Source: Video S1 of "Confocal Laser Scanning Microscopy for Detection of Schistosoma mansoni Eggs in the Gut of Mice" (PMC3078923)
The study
The authors test whether confocal laser scanning microscopy can be used to look for eggs of the parasitic worm Schistosoma mansoni directly in the gut of infected mice, and to judge their state, in comparison with bright-field microscopy of biopsies.

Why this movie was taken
It is part of the first test, on dissected gut. Female NMRI mice were infected with cercariae and killed 20 weeks later; in this test the gut was cut open lengthwise, rinsed and scanned from the mucosal side. The movie shows colon mucosa containing S. mansoni eggs, imaged with a Heidelberg Retina Tomograph II and Rostock Cornea Module (63x water-immersion objective, 670 nm laser). No stain or fluorescent marker is described; grey level is light sent back by the tissue. Single panel, field of view 400 x 400 µm (about 1 µm per pixel). The focus is adjusted during recording, so changes may reflect depth rather than time. The device takes 30 frames per second; the movie's own timing is not stated.

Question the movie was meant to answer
What can be seen of the eggs, outside and inside, in unstained colon mucosa as the focus is changed?

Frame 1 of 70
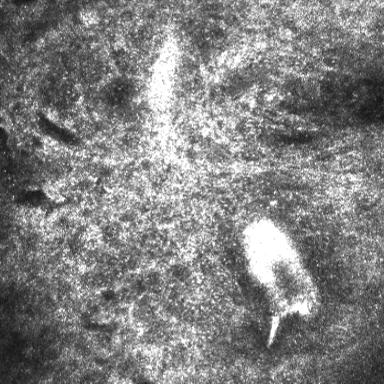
The colon wall here holds eggs of *Schistosoma mansoni*. In this infection, worm pairs live in the mesenteric veins and the female lays eggs in small venules of the gut wall. Each egg has a tough, cross-linked protein shell with a lateral spine, enclosing an embryo that matures into a ciliated miracidium over about a week. Secreted egg antigens provoke granulomatous inflammation, which helps some eggs pass into the lumen. Others stay trapped, die and may calcify. After 20 weeks of infection, eggs of many ages should coexist, and the focus series asks whether shell and contents can be read without stain.

One egg lies partly in the focal plane, its shell returning far more light than the mucosa. The visible body is roughly 120 by 50 µm, and the tapering spine near one end identifies the species. The strong reflection suggests that this plane grazes the shell over much of the egg; the duller patch toward the spined end may be a glimpse inside, but no miracidium can be recognised, so viability remains open. A blurred, egg-length streak elsewhere is probably a second egg at another depth. The surrounding tissue is grainy and fibrous, with dark slits that could be vessels or crypt spaces; no granuloma is clearly outlined.

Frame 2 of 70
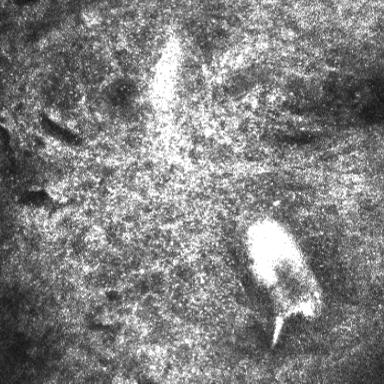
The egg did not visibly change. Egg, spine, neighbouring dark slits and the blurred second egg all shift together by only a few micrometres, so the tissue as a whole moved slightly under the objective. The egg keeps its position relative to the surrounding mucosa, which fits an egg lodged in the wall rather than one loose in rinsed lumen fluid, though one small shift is weak evidence.

The duller patch toward the spined end keeps its place and rough outline within the egg, so it is probably a real feature of the shell or contents rather than speckle. It could be the plane cutting just beneath a curved shell, or a region of contents that scatters less. Nothing inside moves detectably, but two nearly identical views cannot separate a dead embryo from a resting miracidium. The second egg's upper end looks marginally crisper, possibly from a very slight focus change.

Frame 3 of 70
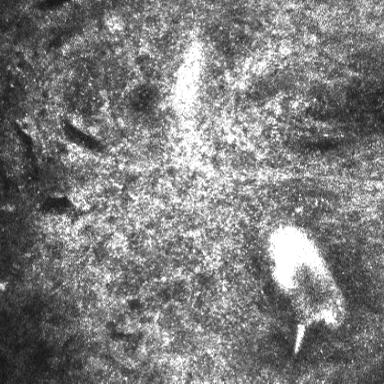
The mucosa carries both eggs along as it slides about 25 µm under the objective. The spined egg, the blurred probable second egg and the dark slits keep their spacing and orientation, so neither egg moves on its own. This larger displacement strengthens the case that the spined egg is held in the wall, since an egg loose in fluid would probably lag or turn. The movement itself probably comes from handling or pressure on the dissected gut, although residual muscle contraction cannot be excluded.

Within the spined egg, the duller patch is slightly larger and better set off from the strongly reflecting area, and the shell rim joining it to the spine base returns less light. A slight change in depth or tilt probably lets the plane cut a little differently through the curved shell. A change in the egg itself is less likely but not excluded, because in this study's other video, of a living egg, the thin wall buckles as the miracidium twitches. The grainy patch still shows no recognisable miracidium or internal movement, leaving viability undecided.

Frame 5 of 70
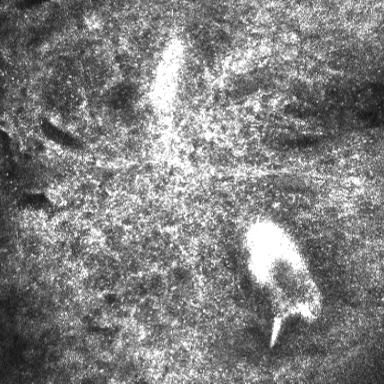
The spined egg is still carried passively by the mucosa, which slides back about 23 µm at a fairly steady pace and nearly undoes the previous shift along the same line. Egg, probable second egg and dark slits move in the same direction, with differences of only a few micrometres that could be slight tissue strain or scan distortion. A push followed by a return fits pressure on the tissue and recoil, and says nothing about whether the embryo is alive.

The shell around the spine base again returns strong light, so the spine now runs into the egg wall almost without a break, as expected for a spine that is part of the shell. The duller patch is now more fully framed by rim on both sides. Since the earlier dimming has reversed, depth or tilt is a better explanation than any change in the egg, and the plane probably cuts just under the shell here. The patch remains grainy, with no recognisable miracidium. A thin, reflective strand crossing the mucosa between the eggs is slightly clearer and may be collagen, though unstained tissue cannot confirm this.

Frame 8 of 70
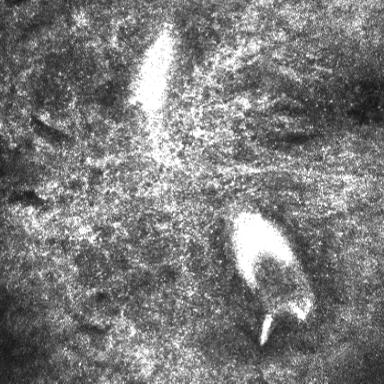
The spined egg now gives a better view behind its shell, because the optical plane is probably passing through the curved wall toward the contents. The duller patch widens steadily from frame to frame, to roughly 50 µm long, while the strong reflection retreats toward the opposite pole and down one flank. That pattern fits an egg lying tilted, so its spined end is sectioned below the shell while the other end is still grazed. An embryo clearing or moving is unlikely, since the second structure and nearby dark slits change too.

The second structure reflects more strongly, broadens and gains sharper edges as it approaches focus, supporting an egg at a different depth. The mucosa carries both another 10–18 µm, with the slight mismatch perhaps from tilt or strain. Inside the spined egg, the exposed area remains finely granular, with no recognisable miracidium outline or movement, so whether it holds a living embryo, dead embryo or debris remains unresolved.

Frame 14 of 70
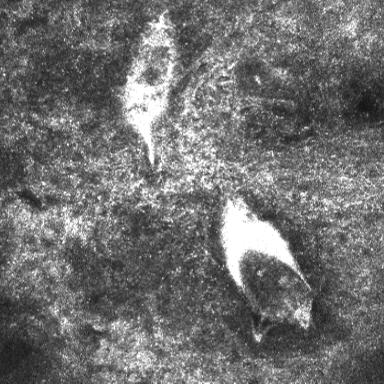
The focal plane is probably moving toward the widest section of both eggs, exposing more of what lies behind their shells. The spined egg now measures about 150 by 60 µm, so the earlier estimate of its size came from a partial section. Its duller area lengthens to roughly 75 µm, bordered by a thin shell line along the flanks, while several small reflective grains appear inside. This finely grained dark body beside a strongly reflecting mass resembles the living egg in this study's other video, where the dark body is the twitching miracidium. A miracidium is therefore a real possibility here, though depth is changing and no independent movement can be separated out. The spine changes from a solid rod to two faint walls meeting at a tip, suggesting a hollow extension of the shell.

The second structure is now convincingly an egg: its uniform glare opens into a dark oval compartment within a reflective rim. Its narrow, pointed end may be a spine seen in projection. Curved strands beside it are newly visible, possibly collagen or displaced mucosa, but insufficient to identify a granuloma.

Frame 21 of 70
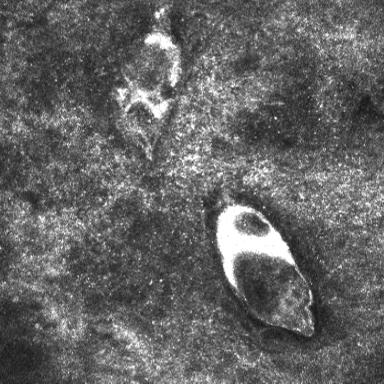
The focal plane goes deeper into both eggs. The lateral spine of the first egg fades while the shell closes into a thin, nearly complete outline, so the spine projects out of this section. A second dark compartment opens gradually at the opposite pole, reaching about 35 µm, but a strongly reflecting bridge still separates it from the larger one. A flat cut through a smoothly convex shell should not leave such a bridge, so the simple tilt proposed earlier is incomplete. Reflective contents are the likelier explanation. In related schistosome eggs, the miracidium lies in a granular, carbohydrate-rich matrix that holds large vacuoles (PMC2575399). The larger dark body could thus be a miracidium and the smaller compartment a vacuole beside it, although degenerating or calcified contents remain possible.

The second egg's glare breaks into a crescent and a ragged ridge between two compartments, its walls tapering to a point. The irregular form hints at a crumpled or ruptured shell and probably a dead egg, although an oblique section could mimic this. A dark margin now surrounds much of the first egg, possibly a tissue gap or optical shadow. Changing depth prevents any test of independent movement in either egg.

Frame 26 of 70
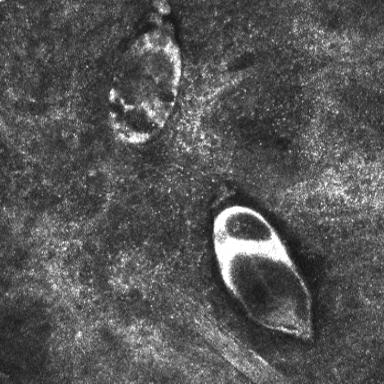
The focus continues deeper, so both eggs are cut at new levels while the mucosa barely slides. The second egg's pointed end fades within a few frames and a blunt, reflective end replaces it, closing an oval of roughly 115 by 65 µm. This weakens the earlier suggestion of a crumpled or ruptured shell: the taper was probably an oblique cut through shell or spine. Its contents now look like uneven reflective clumps around dark cavities, which could be degeneration or an immature embryo.

The first egg loses the notch near its spine base, and its smaller compartment lengthens to nearly 50 µm. The reflective bridge narrows but persists, so it extends through some depth, as material packed between two bodies would. The larger dark body, now roughly 95 µm long with a greyer patch toward the spined end, has the size and texture expected of a miracidium, but movement cannot be judged while the plane shifts.

Parallel fibres appear gradually beside the first egg, forming a band about 25 µm wide, probably collagen or smooth muscle at this deeper level. Fibrosis around the eggs is possible but unproven.

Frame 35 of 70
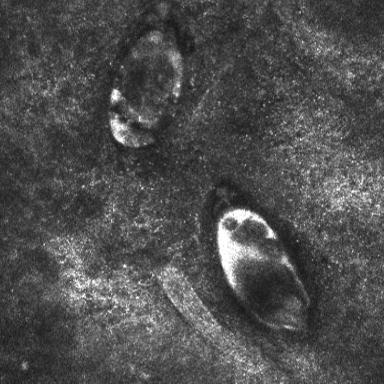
The first egg's contents prove more subdivided as the focus goes deeper. The reflective bridge dims, first on one flank, and its remnant retreats to the other, so it is probably a limited mass of reflective material rather than a full partition. Beside the smaller compartment, a grey patch within the reflective material gradually becomes a round, dark vesicle about 15 µm across. It could be a vacuole in the matrix around a miracidium, as known from related eggs, or a fluid pocket in degenerating contents. The larger dark body remains a candidate miracidium. A change of plane and a shift of the contents would look alike here.

In the second egg, the scattered clumps give way to a more coherent, grainy oval, roughly 90 by 60 µm, separated by a dark cleft from a reflective cap at the blunt pole. This weakens my earlier lean toward degeneration: it could be an embryo or a shrunken dead one, and no independent movement can be identified.

The fibrous band's in-focus stretch shifts along its length, so it runs obliquely through the wall; its parallel striations and sharp edges fit a smooth-muscle or collagen bundle, or a small vessel.

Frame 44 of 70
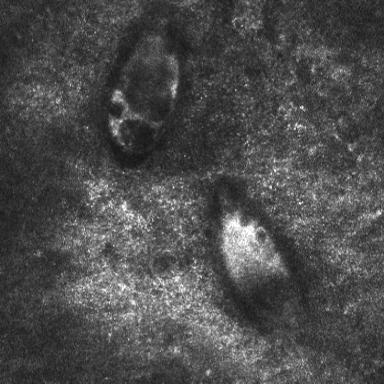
The first egg proves to hold a large, grainy reflective mass at one pole, which corrects my reading of the bridge as a small mass. Bridge and bordering crescent merge into a body about 65 µm long, while the smaller compartment breaks up into several round, dark pockets roughly 8–15 µm across. Vacuoles in the matrix around a miracidium would fit, as would lipid droplets or vesicles in an immature embryo, or degenerating, vacuolated contents.

The second egg's reflective polar cap opens into a dark compartment nearly 40 µm across, bounded by a thin septum, with a smaller pocket on one flank. Its coherent grainy oval darkens into a poorly defined interior, which weakens the case for an intact embryo. With the plane still moving, independent movement cannot be tested in either egg.

The dark margins broaden as the eggs' sections narrow, favouring optical shadow over a real tissue gap. The oblique fibrous band shortens, then leaves focus, with its paired edges among the last parts visible; a small vessel or a bundle both remain possible.

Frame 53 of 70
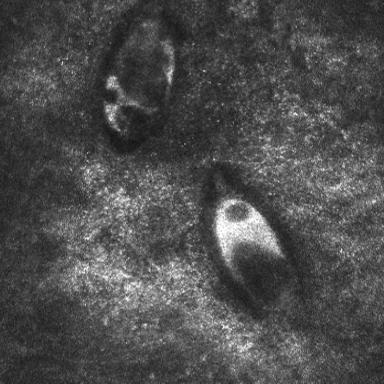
The first egg's contents have rearranged, which is the first evidence of movement inside it. The focus goes near the far side, where the reflective mass dims to a blurred, nearly uniform patch, and then turns back. By now the second egg, with its septum and flank pocket, and the mucosa look almost exactly as they did when the plane last crossed this level, around frame 42. The first egg does not. Its row of 8–15 µm pockets has given way to one round, grey vesicle about 25 µm across at the pole, enclosed by a sharp reflective crescent with a smooth, concave edge against the larger dark body.

A change of depth alone would restore the old pattern in both eggs, so vesicles and matrix in the first egg have probably been displaced while out of view. An active miracidium pushing them is the most interesting cause. However, the mucosa also jolts, carrying both eggs about 10–15 µm, and that could have stirred loose contents. The second egg's septum is a lasting boundary, and nothing inside that egg has detectably moved.

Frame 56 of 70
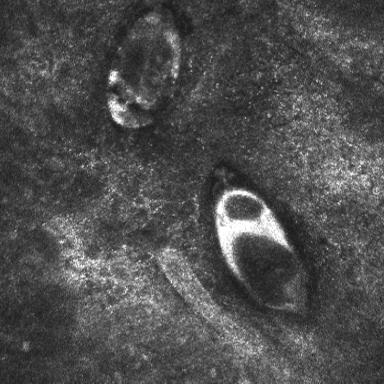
The first egg's contents do not come back in reverse order, although everything around them does. The oblique fibrous band with its sharp parallel edges, the wispy material beyond the egg's pole and the second egg's cleft, clumps and grainy oval all return to the pattern last seen around frame 35. In the first egg, that level held a 15 µm vesicle beside a larger, irregular pocket and a half-faded bridge. It now holds a single vesicle about 40 µm wide, closed by a thin rim at the pole, and a complete, dense bridge. The larger dark body's rounded front lies about 8–10 µm nearer the pole.

Vesicles, matrix and dark body have thus moved relative to the shell. In related schistosome eggs, an active larva lies among large vacuoles (PMC2575399), and here the dark body resembles the twitching miracidium in this study's other video. A living miracidium is therefore plausible, but stirring by the recent jolts cannot be excluded. The vesicle's widening is mostly the focus returning, since it nearly stops once the plane settles. The second egg matches its earlier view closely, so its contents have not detectably moved.

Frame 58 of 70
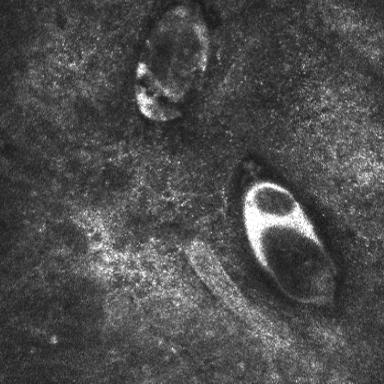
The mucosa slides about 30 µm and carries both eggs and the oblique fibrous band along at nearly constant spacing. The eggs are still moved passively with the tissue, so this slide is no sign of life in either embryo.

Inside the first egg, the contents largely keep their new arrangement. The vesicle stays about 40 µm wide and deepens slightly, while the dense bridge thins from about 14 to 11 µm. The second egg, the band and the tissue beside the first egg stay at the same focal level, so a further shift in focus explains these small changes poorly. The dark body and the vesicle probably shift slightly against each other, either actively or because the sliding tissue stirs loose contents. The dark body remains faintly grained, like the miracidium in this study's other video, but no body outline or organ identifies it directly.

The second egg's polar cap stays separated from its grainy oval by a dark cleft, and its contents do not detectably move.

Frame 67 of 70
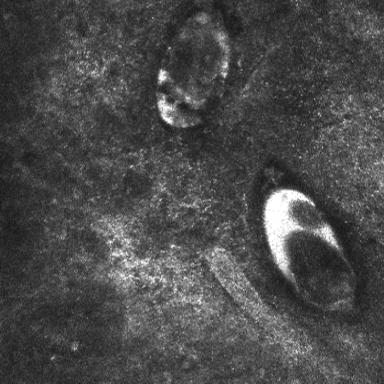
The first egg's vesicle moves inside the shell while everything around the egg stays still in depth. It drifts steadily about 15 µm toward the flank away from the fibrous band and narrows from roughly 40 to 34 µm. Dense material fills the opposite flank, thickening by some 12–15 µm, while the bridge thins to some 5 µm and the rim over the vesicle fades. The second egg, the fibrous band, the tissue on both flanks and the wispy material beyond the pole keep the same pattern throughout, so a focus change or tilt cannot easily explain a shift confined to this egg's interior.

This fits matrix and vesicle flowing around a dark body that presses or turns, as an active miracidium would make them do. The motion is smooth and one-way, without a clear twitch, so settling of loose contents after the tissue slide remains an alternative. If the recording keeps the device's 30 frames per second, the drift takes only about 0.3 s.

The mucosa carries both eggs and the band together by about 22 µm, mostly early in the interval, whereas the vesicle keeps drifting after it slows. The second egg keeps its dark cleft and grainy oval and shows no internal change.

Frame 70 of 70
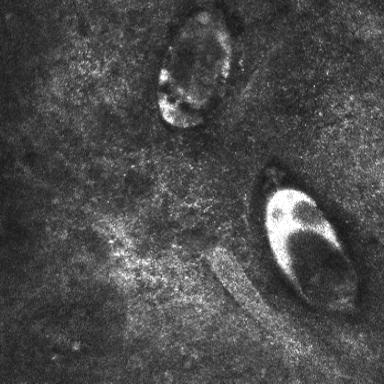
The first egg's dense flank is not solid: a rounded, weakly scattering inclusion about 10 µm across becomes clear in it, beside the larger vesicle. It was hinted at two frames earlier and hidden in between. The second egg and the mucosa hold the same focal level, so this inclusion probably moves through the plane within mobile matrix, rather than coming into view by refocusing. A fainter, smaller spot near the pole persists throughout. Both resemble the 8–15 µm pockets seen earlier and fit vacuoles or lipid bodies of different sizes in the matrix around a miracidium.

The bridge thickens again to roughly 8–10 µm, partly reversing its thinning, and the shell line at the far end weakens. The mucosa, fibrous band and second egg hardly change, so internal movement remains the better reading.

By the end, the first egg probably holds mobile contents around a dark body that could be a living miracidium. Passive drift of vesicles in a dead egg is not ruled out, because no unmistakable twitch is seen. The second egg's grainy oval has shown no internal movement at a repeated level, so it may be a resting or immature embryo or a dead one.

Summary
*Schistosoma mansoni* eggs laid in gut-wall venules carry an embryo inside a tough shell; some reach the lumen, while others lodge in tissue, die and may calcify. This movie follows two eggs in dissected colon mucosa, first through changing depth; the timing is unstated, so I cite frames. In frames 1–5, one egg shows strong reflection and a lateral spine while the second is a blur, and the mucosa slides to and fro. By frames 8–21, the plane passes behind both shells, the spine fades and internal compartments open. Around frames 26–44, the first egg shows a large dark body, a reflective mass and weakly scattering vesicles; the second shows clumps, a grainy oval and a polar cap. The focus turns back by frame 53, and from frame 55 it stays at the level of about frame 35. The second egg and the mucosa repeat their earlier pattern there, but the first egg's contents do not. In frames 58–70, its vesicle drifts about 15 µm and another inclusion appears while the surroundings stay at the same depth. The first egg's contents have therefore moved, possibly pushed by a living miracidium.

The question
The movie answers this in good part. Outside, unstained reflectance shows the egg's shape, the shell and the lateral spine that identifies the species (frames 1–14), with a thin, nearly complete shell outline at about frames 21–26. The second egg's oval form is clear from frame 26, but its spine is not confirmed. Inside, the first egg shows a dark body, roughly 95 µm long, resembling the twitching miracidium in this study's other video, with dense material and vesicles at one pole (frames 26, 44, 56 and 70). The second shows a grainy oval, a cleft and a reflective cap (frames 35, 56 and 70). Internal movement in the first egg (frames 35 against 56, and 58–70) makes a living miracidium plausible but not proven, because loose contents could also drift. The second egg shows no movement, which leaves a resting, immature or dead embryo.

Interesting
1. The two neighbouring eggs behave differently: at the same repeated level, one has rearranged contents and the other is unchanged (frames 35, 56 and 70). They may differ in age, stage or viability. The difference is clear, but its cause is uncertain. A longer recording at fixed focus, a hatching test and viability dyes on the same eggs could test this.

2. Wispy material lies just beyond the first egg's unspined pole and recurs there in frames 26, 56 and 70. It could be host cells, secreted egg antigen with bound antibody, or displaced matrix. I am fairly sure that it is real, but not what it is. Antibodies against egg antigens and leukocyte markers would help.

3. A straight-edged, striated band runs obliquely near the first egg (frames 26, 56 and 70). It could be collagen, smooth muscle or a small vessel; if a vessel, it might be relevant to how eggs reach the tissue. Its presence is certain, but its identity is not. Second-harmonic imaging, with actin and endothelial staining, would separate these.

